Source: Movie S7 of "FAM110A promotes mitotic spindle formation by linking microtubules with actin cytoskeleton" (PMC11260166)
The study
The authors examine FAM110A, a protein found at spindle poles and phosphorylated by the kinase CK1, in cultured human RPE1 cells (hTERT-immortalised). They ask what FAM110A and CK1 do to actin and microtubules during mitosis, using depletion, mutants, a CK1 inhibitor and in vitro assays.

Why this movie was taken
It belongs to the test of CK1 activity. The cells (RPE-sAC) stably express a shuttling actin chromobody fused to GFP, a live probe for actin filaments that can enter the nucleus. Only this GFP channel is shown. Left panel (Ctrl): control, DMSO according to the text. Right panel (PF670462): CK1 inhibitor, 1 µM in the text. Living cells were filmed around nuclear envelope breakdown as single confocal slices (Airyscan), one frame every 25 s. The printed clock (min:s) runs from 00:00 to 06:15; whether 00:00 is exactly nuclear envelope breakdown is not stated for the movie. Scale bar 10 µm.

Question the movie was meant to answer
How does the actin signal inside the cell change over time in early mitosis, and does it differ between control and inhibitor-treated cells?

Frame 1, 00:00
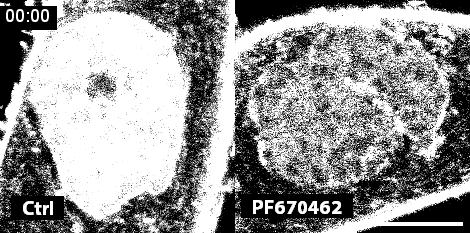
Two RPE1 cells are poised near mitotic entry, when the nuclear envelope opens and nuclear and cytoplasmic contents mix. Actin normally forms a contractile cortex beneath the membrane, which helps the cell round up, and in other human cells an actomyosin network also gathers on the outside of the nuclear envelope before it breaks down (PMC6634967). The shuttling chromobody binds actin but also exists as a free pool, so diffuse signal need not mean filaments. The experiment asks whether CK1 activity shapes how actin reorganises as the envelope breaks down.

Both cells have a strong cortex. In the control, the nucleus holds a high concentration of probe with a sharp edge against the dim cytoplasm, so its envelope is probably still a working barrier; the small region that excludes probe is probably a nucleolus. The inhibitor-treated nucleus is only modestly brighter than its cytoplasm, but a patchy rim of actin probe still outlines it, and a curved line crosses it, probably an envelope fold lined with actin, although a filament bundle is possible.

The weaker nuclear signal more likely reflects an envelope that already leaks, or differing probe expression, than the inhibitor itself: the inhibitor-treated cell in a companion movie starts with a nucleus full of probe. Clipped contrast prevents quantitative comparison, and one cell per condition cannot settle it. Each cell's change from here is the better test.

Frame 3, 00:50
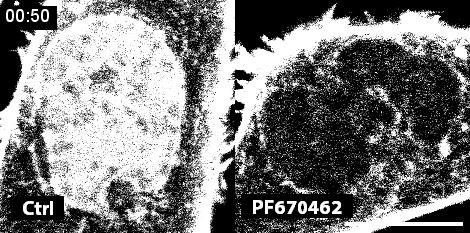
Both nuclei are losing their probe, but the two cells seem to be at different points of envelope breakdown. In the control, the nucleus dims yet still holds far more probe than its cytoplasm. Darker patches now break up the signal, probably condensing chromosomes excluding probe, and a deep pocket indents the lower end. Microtubules and dynein can push in the envelope this way; neither is labelled here, but in a companion control cell a tubulin-labelled spindle pole sits in just such a pocket.

The inhibitor-treated nucleus empties in two steps: by 00:25 it has fallen level with its cytoplasm, and by 00:50 it is clearly darker. Its actin-probe rim is distinct at 00:25, then fragmentary by 00:50, while the internal curved line persists but bends more, with cytoplasmic signal filling the notch beside it. The first step fits a leaky envelope. Leakage alone should only equalise the compartments, so chromatin exclusion or probe binding to cytoplasmic filaments probably adds to the second.

Its cortex stays strong and its edge turns spiky, consistent with retraction fibres left as the cell rounds; the control shows some too. Different stages could therefore explain the contrast without any CK1 effect.

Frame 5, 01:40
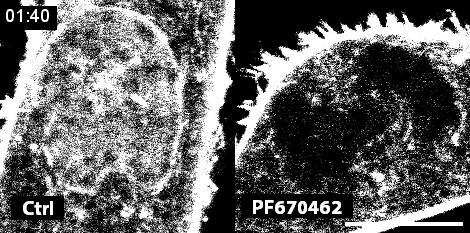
The control nucleus now loses most of its stored probe: it is clearly dimmer at 01:15, and by 01:40 only modestly brighter than the cytoplasm. Its envelope has probably become permeable, although reduced import could contribute. A thin actin-probe rim now follows the nuclear edge and the lower pocket, so the nucleus keeps its shape while it leaks. This rim may be newly assembled filaments, or older ones unmasked as the soluble pool drains. Short bright streaks inside could be filaments or probe squeezed between chromosomes.

The control now resembles the inhibitor-treated cell at 00:00, which strengthens the idea that the two are offset in stage. The useful test is whether its interior also goes dark.

The inhibitor-treated cell is already past that: from 01:15 cytoplasmic probe cuts into its former nucleus from two opposite sides, as a wedge below the cortex and as a broader filling around the notch, leaving two dark lobes where chromosomes probably lie. The envelope has probably opened at both places. Its rim survives only as a short arc beside one lobe, and the internal curve is faint. Its cortex thickens locally at 01:15, then becomes a smoother arc fringed with spikes, consistent with continued rounding.

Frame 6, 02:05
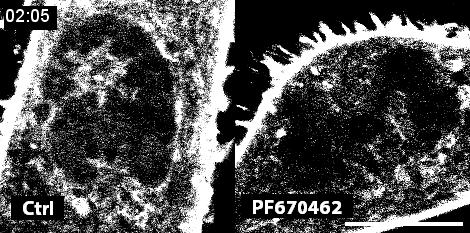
The control cell now passes the test set earlier: within 25 s its nuclear interior drops from modestly brighter than the cytoplasm to clearly darker, as the inhibitor-treated cell's did by 00:50. The cytoplasm around it brightens, consistent with nuclear probe spilling out through a failing envelope. CK1 inhibition is therefore not needed to explain the dark interior, and the control probably just runs about 75-100 s behind.

The control's actin-probe rim survives in pieces, strongest along one side, and the lower pocket has lost its clean outline. A branching patch stays bright in the upper interior and sends short stubs into the dark region below it. Freely diffusing probe should even out quickly, so this may be filaments, although probe-filled gaps between chromosomes would look similar.

In the treated cell, the wedge below the cortex broadens into grainy signal between the dark lobes, and a straight streak close to 3 µm long now lies between them, where the curved line had been. It may be a filament bundle, possibly left from the old fold. Brighter clusters gather beside the dark zone, and the cortex stays smooth and strong.

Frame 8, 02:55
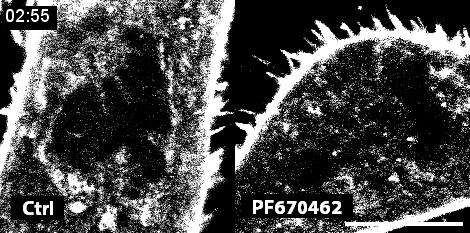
The control cell's former nucleus is now being opened up by actin probe at two opposite ends, while chromosomes probably occupy the shrinking dark zone. At 02:30 the bright patch in the upper interior sharpens into fine branches, two of them straight prongs about 2 µm long between dark lobes, and signal pushes up from the lower pocket. By 02:55 the dark crescent that had separated the patch from the upper cytoplasm has filled, so the two now join; the prongs remain in the same place, though fainter. The prongs favour filaments, though probe filling gaps between chromosomes remains possible. The two sites might face the spindle poles, which are unlabelled. The inhibitor-treated cell was entered from two sides in the same way by 01:15, so this pattern does not need CK1 activity.

Actin probe still lines one side and the lower corner of the dark zone, with bright clusters below. At the matching moment, about 50 s after its own interior went dark, the inhibitor-treated cell kept only a short arc, so any difference in the rim is one of extent.

In the treated cell, the straight internal streak is still sharp at 02:30 and gone by 02:55. Diffuse, grainy probe with scattered spots now spreads across much of the interior, without a clear rim.

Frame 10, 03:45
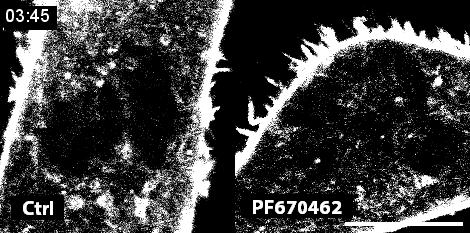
The control cell keeps its straight actin-probe prongs in the chromosome region for about 50 s before losing them: the pair already present at 02:30 is sharp again at 03:20, forming a bright fork about 3 µm long between dark lobes, and by 03:45 it has broken up or left the focal plane. Scattered puncta now occupy the area near its base. Prongs that hold their place over three frames strengthen the case for filaments, although probe squeezed between chromosomes is not excluded. In a companion control cell a similar streak lies between the spindle poles before labelled microtubules span that gap, so such filaments need not follow microtubules. A faint strip still runs toward the persistent lower spot, partly dividing the dark zone, probably between chromosome masses.

The control's side rim loses its distinct line by 03:20, and only traces remain at the lower corner by 03:45. Its body also narrows, by about 1 µm since 02:55, consistent with rounding.

The inhibitor-treated cell stays dim and grainy, with scattered spots and a brighter patch near the lower cortex. It shows no pair of prongs, but its single streak at 02:05-02:30 was about as sharp as the control's, and one slice could miss such structures.

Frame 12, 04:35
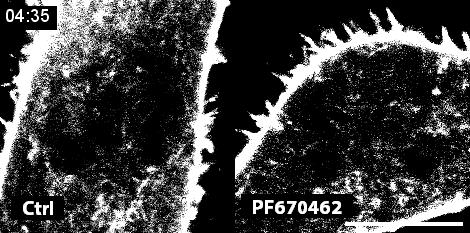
The control cell's chromosome region stays mostly empty of actin probe. At 04:35 grainy signal reaches into the upper part of one dark lobe, so that lobe looks broken up, but the rest of it and the whole of the other remain as dark as at 04:10. Cytoplasm may be entering between chromosomes there, or some may have left the slice. No fork re-forms, although a faint straight strip still runs between the lobes at 04:35. At 04:10 short curved streaks arch below the lower pocket; by 04:35 they give way to a looser oblique track. These may be filaments around a spindle pole or actin-coated membranes, both unlabelled.

The control broadly resembles the inhibitor-treated cell at about 02:55, so stage offset still explains much of the contrast.

The treated cell forms thin straight streaks at 04:10, one about 2-3 µm long and nearly as sharp as the control's prongs, and loses them by 04:35. Straight internal streaks are therefore not exclusive to the control. Its cortex thickens locally, and a long bent spike vanishes within 25 s; some spikes may therefore be dynamic protrusions rather than anchored retraction fibres.

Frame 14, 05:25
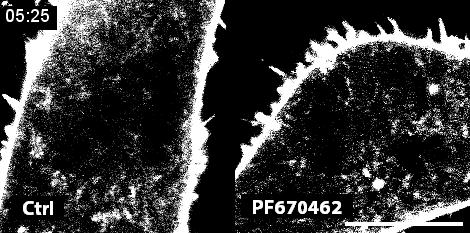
The control cell's chromosome region still excludes most actin probe: at 05:25 a broad dark zone spans its middle, and the partial filling of one lobe seen at 04:35 has faded. Chromosomes probably still occupy this slice. The surrounding upper cytoplasm also dims, however, so some of the darkening may be bleaching or probe loss across the cell. At 05:00 thin, straight streaks lie just above the dark zone, and they are gone by 05:25, so any filaments there are again short-lived in this plane. Clusters persist below it, and a small ring appears near the cortex, possibly an actin-coated vesicle.

The inhibitor-treated cell keeps its grainy interior and dark patches. One spot enlarges into a round body, and a second, about 1 µm across, appears by 05:25. These may be actin-coated endosomes or probe aggregates, and nothing ties them to CK1 inhibition. The two interiors now look broadly alike, which favours stage offset for much of the earlier contrast.

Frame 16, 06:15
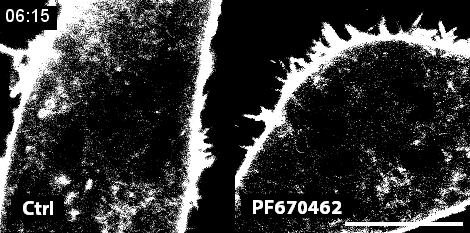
Both cells now keep actin probe at low, patchy levels around their probable chromosome regions, with no rim or sustained filament array in either. The control's dark zone persists, and clusters still gather below it. At 05:50 a bright straight rod about 1.5 µm long lies inside it and is gone by 06:15, so short-lived filaments, or a small actin-coated body, still appear there. Its upper cytoplasm is bright again by 06:15, so bleaching alone does not explain the dimming at 05:25.

The control's most active actin is now at the cortex: one upper side, nearly smooth at 05:50, thickens and sends out a branched, spiky protrusion within 25 s, probably by local polymerisation. Its body has narrowed from about 19 to 16 µm since 00:00, consistent with slow rounding. Beneath the protrusion, the small ring becomes a diffuse patch, then two compact bodies appear nearby, possibly actin-coated vesicles.

The inhibitor-treated cell loses its large lower round body by 05:50 and the other by 06:15, which fits moving or short-lived vesicles better than stable aggregates. Faint streaks at 05:50 also vanish, while a grainy cluster forms beside the dark patches.

Over the whole movie, the control's more complete rim and paired prongs remain the best candidate differences, but the treated cell's own sharp streaks, the stage offset and one slice per cell leave a CK1 effect unproven.

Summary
As mitosis begins, the nuclear envelope opens and the actin pools of nucleus and cytoplasm mix, while the cortical actin helps the cell round up. At 00:00 the control nucleus still concentrates the actin probe, whereas the inhibitor-treated nucleus is only modestly brighter than its cytoplasm and has a patchy actin-probe rim. The treated interior is level with its cytoplasm at 00:25 and dark by 00:50; from 01:15 cytoplasm enters it from two opposite sides, and its rim is down to a short arc by 01:40. The control nucleus drains by 01:40, exposing a thin rim and a lower pocket, then goes dark by 02:05. Chromosomes probably exclude probe there. From 02:30 to 02:55 its chromosome region is also entered from opposite ends, and a pair of straight prongs lasts from 02:30 to 03:20. Its rim is down to traces by 03:45. A dark zone persists to 06:15, with one partial filling at 04:35. The treated interior turns grainy, with straight transient streaks at 02:05-02:30 and 04:10. Both cortices remain strong. The treated edge becomes a smooth, spiky arc, while the control narrows from about 19 to 16 µm.

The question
The movie answers this partly. It clearly shows the change over time: nuclear probe is lost, the interior darkens, cytoplasm enters from two sides, and patchy signal remains (control 00:00, 02:05, 02:55; treated 00:00, 00:50, 01:15). The treated cell runs about 75-100 s ahead, which accounts for most of the contrast. The inhibitor-treated cell of a companion movie starts with a probe-filled nucleus, so the weak start here is probably stage or expression. What remains is a more complete rim (control 01:40 and 02:55 against treated 00:00-00:25 and 01:40) and paired prongs over three frames in the control, against single streaks of similar sharpness in the treated cell. That could fit less internal actin assembly without CK1 activity, but does not show it. Contrast is clipped, the treated cell's earlier nucleus was not filmed, and by 06:15 the interiors look alike. One cell and one slice each leave a CK1 effect unproven.

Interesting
1. The nuclear region becomes darker than the cytoplasm in both cells (00:50 treated, 02:05 control). Leakage alone would only equalise them, so condensed chromosomes may exclude probe, or cytoplasmic filaments may retain it. I am confident of the drop, not the cause. Test: image inert GFP with a DNA dye and the chromobody.

2. In both cells, cytoplasmic probe enters from two opposite sides (treated 01:15, control 02:30-02:55), in the control including the former pocket. In a companion control cell, such a pocket holds a tubulin-labelled spindle pole. The poles may open the envelope there and organise actin locally. The two-sided entry is clear, the role of the poles tentative. Test: add centrosome, microtubule and lamin markers in 3D, then depolymerise microtubules or inhibit dynein.

3. The control cortex suddenly forms a branched, spiky protrusion (05:50-06:15), and a bent spike in the treated cell vanishes within 25 s. Some edge structures may be actively polymerised, not passive retraction fibres. I am fairly sure of the dynamics, less of the mechanism, since structures can leave the slice. Test: fast volume imaging with Arp2/3 or formin inhibitors and an adhesion marker.

